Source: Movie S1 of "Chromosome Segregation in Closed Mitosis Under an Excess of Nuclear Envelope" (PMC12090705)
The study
Budding yeast (Saccharomyces cerevisiae) divides its nucleus without dismantling the nuclear envelope. The authors deplete Nem1, part of a phosphatase complex that limits nuclear envelope growth, with an auxin degron (nem1-aid*, auxin IAA) and examine nuclear division, especially the right arm of chromosome XII, which carries the ribosomal DNA (rDNA).

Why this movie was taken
It is the first example of a single live Nem1-depleted cell, from an asynchronous culture in SCcshl medium, attached to the well with concanavalin A. Panels, left to right: transmitted light (T-PMT), Hta2-mCherry (red, chromatin), TetR-YFP (green; a bright spot marks the telomere of the chromosome XII right arm, diffuse signal is nucleoplasm), Net1-eCFP (cyan, rDNA/nucleolus) and merge. Airyscan 2 confocal; typically a single focal plane every 5 min for 2 h; the clock is printed in the frames. The length of the scale bar is not stated in the available text.

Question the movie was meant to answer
In a cell lacking Nem1, how do the shape and position of the chromatin, the rDNA and the chromosome XII telomere change over time?

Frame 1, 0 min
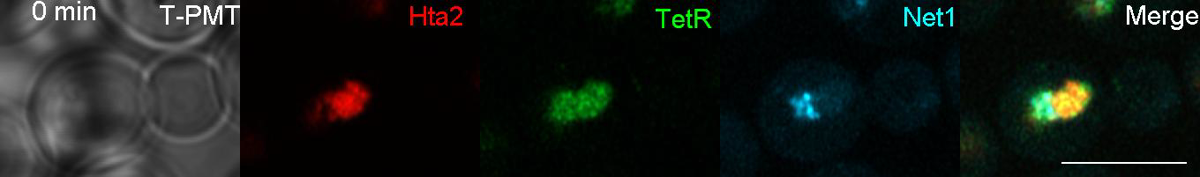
Budding yeast keeps its nuclear envelope closed through mitosis, so the spindle must pull sister chromosomes apart inside a membrane that has to stretch and divide with them. Normally, Nem1 with its partner Spo7 activates the lipin Pah1, which steers phosphatidic acid toward storage lipid and away from membrane phospholipids. In other work, losing this brake makes the envelope overgrow, often as an extension beside the nucleolus. The rDNA there lies on the right arm of chromosome XII, among the last regions to segregate, so the experiment asks whether surplus envelope alters how the chromatin, rDNA and arm's telomere are arranged and separated.

At the start this Nem1-depleted cell has one undivided chromatin mass. The nucleus is elongated and polarised: Hta2 chromatin fills the end facing the smaller adjoining cell, while Net1 marks a compact, lumpy rDNA at the opposite end, where histone signal is weak. Free TetR fills both regions, so they share one nucleoplasm. No telomere spot stands out, perhaps because it lies outside this focal plane. The adjoining cell shows no chromatin in this plane; it may be a bud, which would suggest a nucleus before anaphase, but it could be a separate neighbour. The elongation may reflect extra envelope, though no membrane marker shows this directly.

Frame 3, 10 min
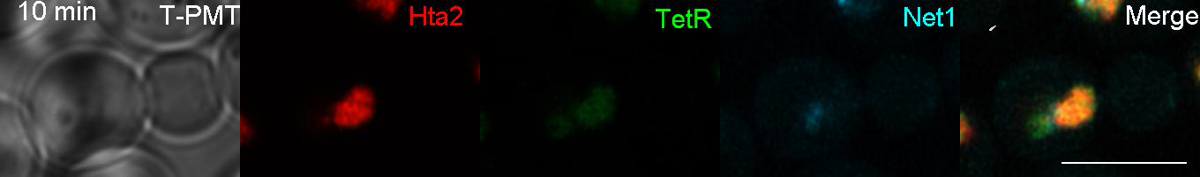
The nucleus stays undivided, but its far end now looks like a nucleoplasmic extension reaching past the rDNA. By 5 min the telomere appears as one bright TetR spot at that tip, beyond Net1, with the Hta2 mass at the opposite end. Chromatin, rDNA and telomere thus lie in the order of the right arm itself, suggesting that its distal part reaches into the extension. Telomeres commonly attach to the envelope, which could hold the end there. One spot fits sister telomeres still together, or an unreplicated arm.

By 10 min the spot is lost, most likely because it left the focal plane, which would also explain its absence at the start. Diffuse TetR still fills a lobe with little histone, while the fainter Net1 sits near its junction with the chromatin. This fits surplus envelope forming a flare, though without a membrane marker. Because TetR and Net1 both dim, bleaching or focus is likelier than rDNA loss. No chromatin enters the adjoining cell, so there is no sign of anaphase.

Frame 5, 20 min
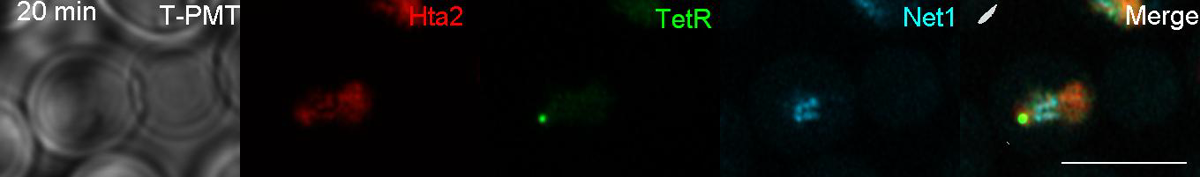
The nucleus keeps its polarised order, and a part of the right arm beyond the rDNA now becomes visible. The telomere is back at the same tip by 15 min and still there at 20 min as a single TetR spot, so its absence at 10 min was probably focal. Hta2 now shows a small chromatin knob beside it, joined to the main mass by thin histone strands alongside the rDNA. The extension therefore holds chromatin, correcting my picture of a nearly histone-free lobe. The knob plausibly contains the arm between rDNA and telomere, though Hta2 cannot identify chromosomes.

Net1 brightens again, so bleaching does not explain its earlier dimming. The rDNA resolves from a lumpy cluster into two roughly parallel strands along the nuclear axis. These could be sister arrays, or two sides of one folded loop; condensation before anaphase could sharpen either, but refocusing could too. The main chromatin remains on the side facing the adjoining cell, with none inside it, so segregation has not visibly begun.

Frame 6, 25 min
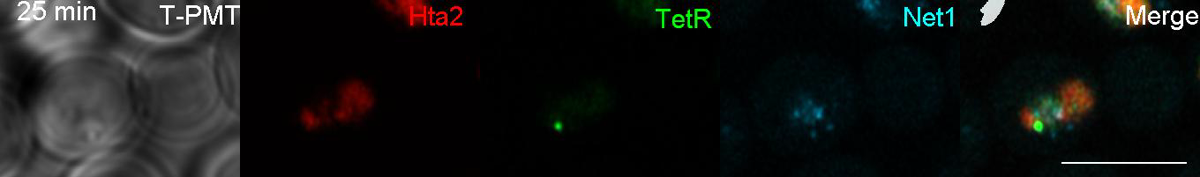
The nucleus remains undivided, but its distal chromosome XII region is mobile inside the extension. The TetR spot, still single, has left the very tip and now lies on the flank of the small Hta2 knob, nearer the rDNA; relative to the knob it moved about a quarter of the distance between knob and main chromatin mass. The telomere is therefore not fixed at the tip. In cells arrested before anaphase, this telomere also moves rapidly and extensively while the start of the rDNA array stays put [PMC9375157], so sliding along the envelope or free diffusion is plausible within 5 min, although a rotating nucleus could look similar.

The rDNA no longer shows two parallel strands: Net1 now forms puncta between the knob and a rounder main chromatin mass. This weakens my suggestion of progressive condensation before anaphase. The array may have loosened or folded differently, but focus also shifted, so a different slice through the same looped rDNA is at least as likely. Two of the outer Net1 dots lie where there is no histone and no TetR, so they are outside the nucleus and are probably autofluorescent granules, not rDNA. With one telomere spot and no chromatin in the adjoining cell, segregation is still not evident.

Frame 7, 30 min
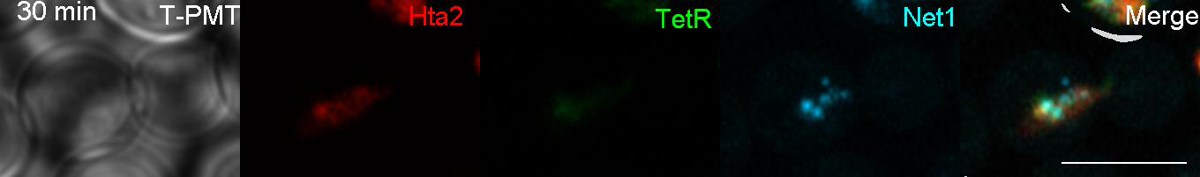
The nucleus now appears to be entering the junction with the adjoining cell, which favours that cell being its bud and suggests the start of anaphase. The round main chromatin mass and distal knob have given way to one continuous Hta2 spindle shape, tapering to a thin point at the junction. Diffuse TetR fills the same taper, so nucleoplasm extends there too. An elongating spindle pulling centromeres through the neck would draw the closed envelope into such a point; in late metaphase a nucleus can also stretch across the neck, as a bow-tie [PMC9375157], and the marked focal shift could exaggerate the change.

The rDNA lags: Net1 is brighter, with its largest clumps near the trailing end and smaller beads strung along the axis toward the neck. This fits an array being pulled from its centromere side, though the beads could be another slice through the loop. One further dot beside the nucleus lacks both histone and TetR and is probably not rDNA. No sharp telomere spot is present; a blurred TetR patch overlaps the brightest rDNA clump and could be the telomere just out of plane, so its separation cannot be judged.

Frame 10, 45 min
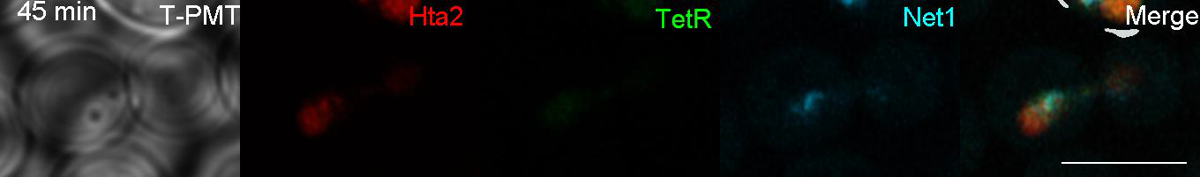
The nucleus goes through anaphase, confirming that the adjoining cell is its bud. By 35 min a small Hta2 knob has entered the bud, and by 40 min a round chromatin mass sits there, joined to the mother's by a thin bridge.

The leading end of the rDNA travels with the first chromatin, but the rest of the array parts late. At 35 min Net1 is one thin thread running from the mother's chromatin through the neck into the bud's knob, as expected if the spindle pulls the bud-bound array from its centromere side while its distal end lags. The one visible telomere is still in the mother, off to the side of the thread about a fifth of the way from its rear end, so the distal arm does not simply trail straight behind the rDNA. Its sister may be unseparated or out of plane. Afterwards no sharp spot appears, only a weak TetR concentration in the mother at 40 min and another in the neck at 45 min.

By 45 min Net1 is mostly in the mother, with a faint patch in the bud, so the arrays have probably largely parted, although the bud's dimmer Hta2 suggests defocus. The mother's polarity has reversed: chromatin now caps the far end and rDNA faces the neck, fitting centromeres drawn to the mother pole. Faint Hta2 and TetR between the masses suggest the nuclear bridge persists.

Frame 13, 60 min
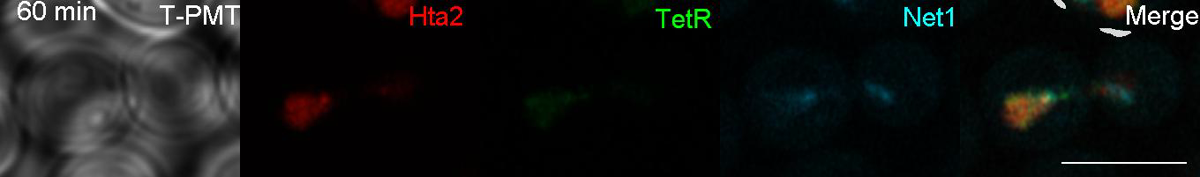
The two daughter nuclei have separated their bulk chromatin, but the closed envelope still appears to connect them in late anaphase. At 50 min the Hta2 masses are similar in size and brightness, so the bud's earlier dimness was largely focal and its share of Net1 may have been underestimated. Free TetR fills a thin bridge with little histone, as expected of a nucleoplasmic tube that most chromatin has left.

The chromosome XII telomeres are probably separating in that bridge. One TetR bead lies on the mother's side of the neck and is brighter than the diffuse TetR of either nucleus, which nucleoplasm in a narrow tube should not be; a second, elongated bead lies in the neck toward the bud. By 55 min a compact spot sits at the neck-facing edge of the bud's chromatin, while a fainter bead remains on the mother's side. Sister telomeres following their arms into each cell explain this best, although the beads are faint.

The rDNA now clearly belongs to both nuclei: by 55 min Net1 forms a compact, bright arc in the bud, and at 60 min a short bar there and a strand in the mother pointing toward the neck. Anaphase condensation by condensin could compact it, but focus also varies. A separate Net1 dot in the mother at 55 min lies outside the nucleus, without histone or TetR, so this channel also reports something other than rDNA. At 60 min a TetR-filled tail still reaches from the mother chromatin toward the neck; its link to the bud is too faint to decide.

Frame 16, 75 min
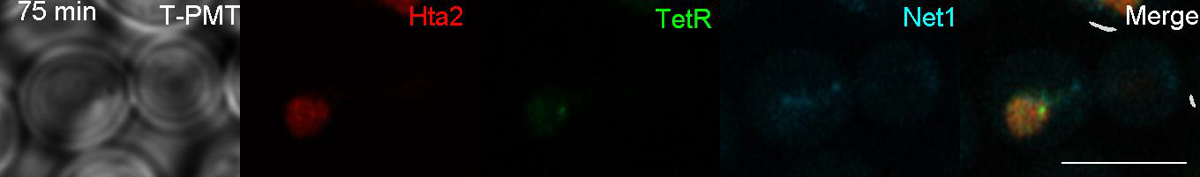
The chromosome XII telomeres have separated into the two cells, and the mother's telomere moves back toward its bulk chromatin as mitosis ends. At 65 min one bright TetR spot sits at the neck-facing tip of the mother's chromatin, and a fainter one lies in the bud, with rDNA and then bulk Hta2 behind it. That order, telomere trailing nearest the neck, is expected when centromeres lead, and it supports my reading of the earlier bridge beads as sister telomeres.

The mother's chromatin then loses its taper, and by 70 to 75 min its telomere lies against the rounded mass, at little more than half its earlier distance from the centre of that mass. The stretched arm may have recoiled once tension was released, although a different slice could contribute.

The nuclei are not yet clearly parted. At 70 min faint TetR beads still run from the mother's nucleus through the neck to the bud's, with almost no histone, so a thin nucleoplasmic bridge probably persists. It is not seen at 75 min, but the whole bud nucleus has then gone out of focus, so this does not show that the bridge was cut.

A faint Net1 dot lies on the mother's part of that bridge at 70 min and may be trailing rDNA. At 75 min a Net1 strand reaches toward a dot near the neck, beyond the telomere, but the dot itself has no detectable TetR. It may therefore be outside the nucleus, and its identity as rDNA is uncertain.

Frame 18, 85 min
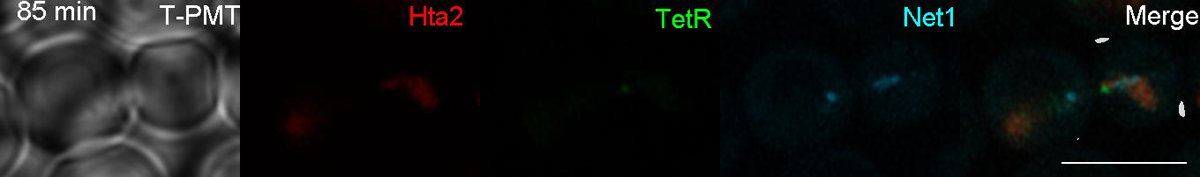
The two daughter nuclei still place their chromosome XII telomeres on the sides facing the neck. In the bud, Hta2 returns at 85 min as a bent mass with a narrow arm reaching the neck; Net1 forms a short bar along that arm, and a sharp telomere spot sits at its tip. At 80 min the bud's TetR spot is fainter, while the mother's telomere is bright at the base of its own neck-facing taper, closer to bulk chromatin than at 65 min. Both cells therefore hold a sister, and the bud's arm is the more extended of the two.

The mother's taper at 80 min shows that its rounding at 75 min was partly a different slice, and its dimming at 85 min is again focal.

At 80 min faint TetR again continues from the mother's taper through the neck to the bud's telomere, with almost no histone, so the nuclei are probably still joined by a nucleoplasmic tube about half an hour after bulk separation. At 85 min the signal between the nuclei is too weak to tell.

A bright Net1 dot near the mother's neck, well away from bulk chromatin, lies just beyond the end of the mother's visible TetR extension and has much less TetR than the bud's rDNA bar. It could be rDNA held in a narrow extension or bridge, plausibly made of surplus envelope, but it could also be a non-nuclear granule like the dot seen outside the nucleus at 55 min.

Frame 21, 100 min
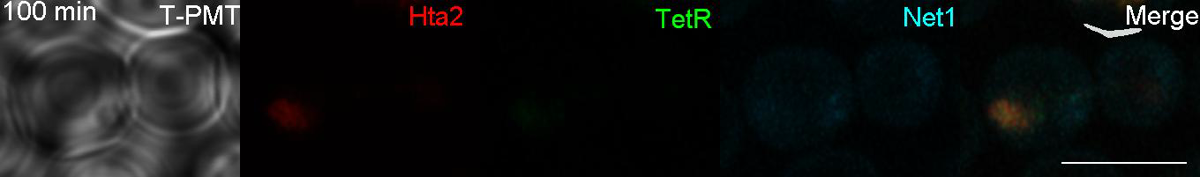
The mother's bulk chromatin stays compact and well away from the neck, as expected after the spindle stops pulling, although only one slice is visible. Hta2 forms a rounded mass at 90 and 95 min, slightly elongated by 100 min, and diffuse TetR overlaps it, so that region keeps its nucleoplasm. Neither telomere is resolved.

The neck-side Net1 signal gives mixed evidence. At 90 min a faint Net1 patch overlaps a faint TetR tail, as rDNA or nucleolar material in a nucleoplasmic extension should. At 95 min Net1 appears as a dot and a neighbouring patch, and at 100 min as weak puncta, but no clear TetR marks them, and refractile material lies nearby in transmitted light. Some of this signal is therefore probably autofluorescence. Faint Net1 also lies over the bulk chromatin at 90 min, with a dot at its margin at 95 min, so at least part of the mother's rDNA may sit beside the main mass.

The bud's Hta2, TetR and Net1 fade together as focus shifts, so this does not indicate loss or rearrangement.

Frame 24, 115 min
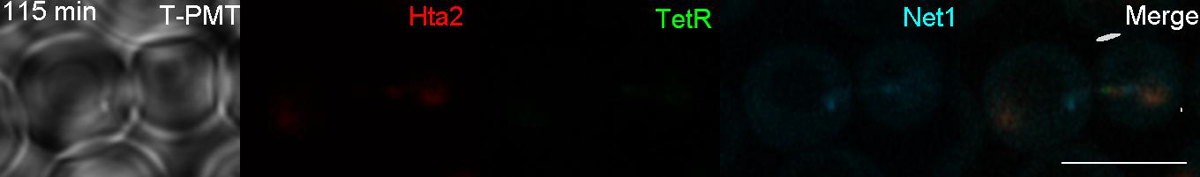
The bud nucleus still holds its chromosome XII right arm stretched toward the neck, about an hour after the bulk chromatin separated. When it returns to focus at 105 min, a compact TetR spot nearly twice as bright as the bud's diffuse TetR marks the neck-side end, most likely the telomere; at 115 min a fainter TetR signal lies in the same place, at the tip of a small Hta2 knob. A Net1 thread runs between knob and main mass. This repeats the pre-anaphase order of bulk chromatin, rDNA and distal arm, so the knob is plausibly the region beyond the rDNA. Anaphase pulling has probably ended, so surplus envelope could be letting the arm stay extended, but incomplete retraction or a bridge remnant is possible.

In the mother, compact Hta2 stays far from the neck, while the Net1 dot recurs beside the neck. At 105 min a small TetR patch lies next to this dot, on the neck side, but does not overlap it; it may be a remnant of the nucleoplasmic extension. The dot itself has no TetR at 105, 110 or 115 min, although the bud's rDNA thread has some, and a refractile granule lies close by. Autofluorescence or material outside the nucleus is therefore likelier than displaced rDNA. Neither cell shows a new nuclear division.

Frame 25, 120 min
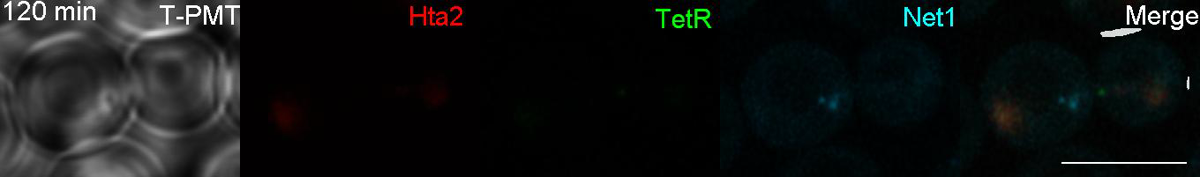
The bud's chromosome XII right arm apparently stays extended to the end of the movie, its telomere just inside the neck. The TetR at the knob's tip has become a single sharp spot, and only a faint Hta2 strand runs back from it toward the main mass. The spot lies about as far from the bud's bulk chromatin as the telomere lay from the undivided bulk at 20 min. This strengthens the case that the 115 min knob was distal arm chromatin. The knob and the bud's Net1 thread dim together, so a slightly different slice is likelier than decondensation or rDNA loss.

In the mother, bulk chromatin remains far from the neck. The neck-side Net1 signal resolves into two close puncta that overlap the refractile granule and show no detectable TetR. They are probably autofluorescent or outside the nucleus, so the position of the mother's rDNA at the end is uncertain.

Chromatin and telomeres thus appear able to segregate without Nem1, while the bud's arm remains stretched about 70 min after bulk separation. Surplus envelope could accommodate this, as could a lasting nuclear bridge or a vacuole shaping the nucleus; one cell with neither a membrane marker nor a control cannot tell these apart.

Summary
Yeast segregates chromosomes inside an intact nuclear envelope, and Nem1 normally restrains envelope growth. In this Nem1-depleted cell, the undivided nucleus was polarised from the start: bulk chromatin faced the bud, with rDNA behind it. At 5 min and from 15 to 25 min a single telomere spot lay beyond the rDNA, joined from 15 min by a small chromatin knob, matching the order of chromosome XII's right arm. In earlier work, Nem1 depletion likewise gave finger-like nuclear extensions holding the rDNA in G2/M cells [PMC9375157].

The nucleus tapered into the neck at 30 min, chromatin entered the bud at 35 min, and two chromatin masses were separate by 45–50 min. The rDNA stretched as one thread from mother into bud at 35–40 min and had largely parted by 45–55 min. Sister telomeres probably separated in the bridge at 50–55 min and lay in different cells by 65 min. A thin nucleoplasmic bridge still seemed to join the nuclei at 70 and 80 min.

Afterwards the mother's telomere moved back toward its bulk chromatin, whereas the bud's right arm still extended toward the neck at 85, 105, 115 and 120 min. Surplus envelope could accommodate this, but no marker shows the membrane. Focal shifts and bleaching explain much of the dimming.

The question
The movie answers partly. Before anaphase, chromatin forms a bulk mass and distal knob with rDNA between them, and the telomere moves from the tip to the knob's flank (20–25 min). During anaphase, bulk chromatin divides (35–50 min), rDNA spans both cells and then parts (35–55 min), and telomeres separate last, near the neck (50–65 min). Later, the mother's telomere lies beside its bulk chromatin (70–80 min), while the bud keeps its rDNA as a bar or thread and its telomere near the neck (85–120 min). The mother's late rDNA position is unclear. Single planes lose the telomere often, so its path is incomplete. Without a control, these changes cannot be assigned to Nem1 loss.

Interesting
First, the telomere shifts within 5 min (20–25 min) while the knob stays distal. It may be loosely tethered to the envelope; it is also highly mobile in cells arrested before anaphase [PMC9375157]. Confidence is moderate, because nuclear rotation could mimic this; fast z-stacks with a nuclear-pore marker, with and without telomere-anchoring mutations, would test it.

Second, the bud's arm remains extended about 70 min after bulk separation, its telomere as far from bulk chromatin as before anaphase, while the mother's telomere had drawn back by 70 min. Daughter nuclei may inherit surplus envelope unequally, a lasting bridge may hold the bud's arm, or a vacuole may shape the nucleus, since vacuoles usually lie beside the extensions of Nem1-depleted cells [PMC9375157]. Extension is fairly secure, asymmetry less so because the mother's telomere is not seen after 80 min; three-dimensional imaging of membrane and vacuole markers, followed by cutting the neck region with a laser, would separate these.

Third, the mother's neck-side Net1 signal lies away from bulk chromatin from 85 min, resolving into two puncta at 120 min. These puncta mostly lack TetR and lie near a refractile granule, and similar dots appeared outside the nucleus at 25, 30 and 55 min, so autofluorescence is the likeliest explanation, although a patch at 90 min did overlap faint TetR and displaced rDNA is not excluded. An rDNA-bound operator array, a second nucleolar protein and an untagged strain would distinguish them.

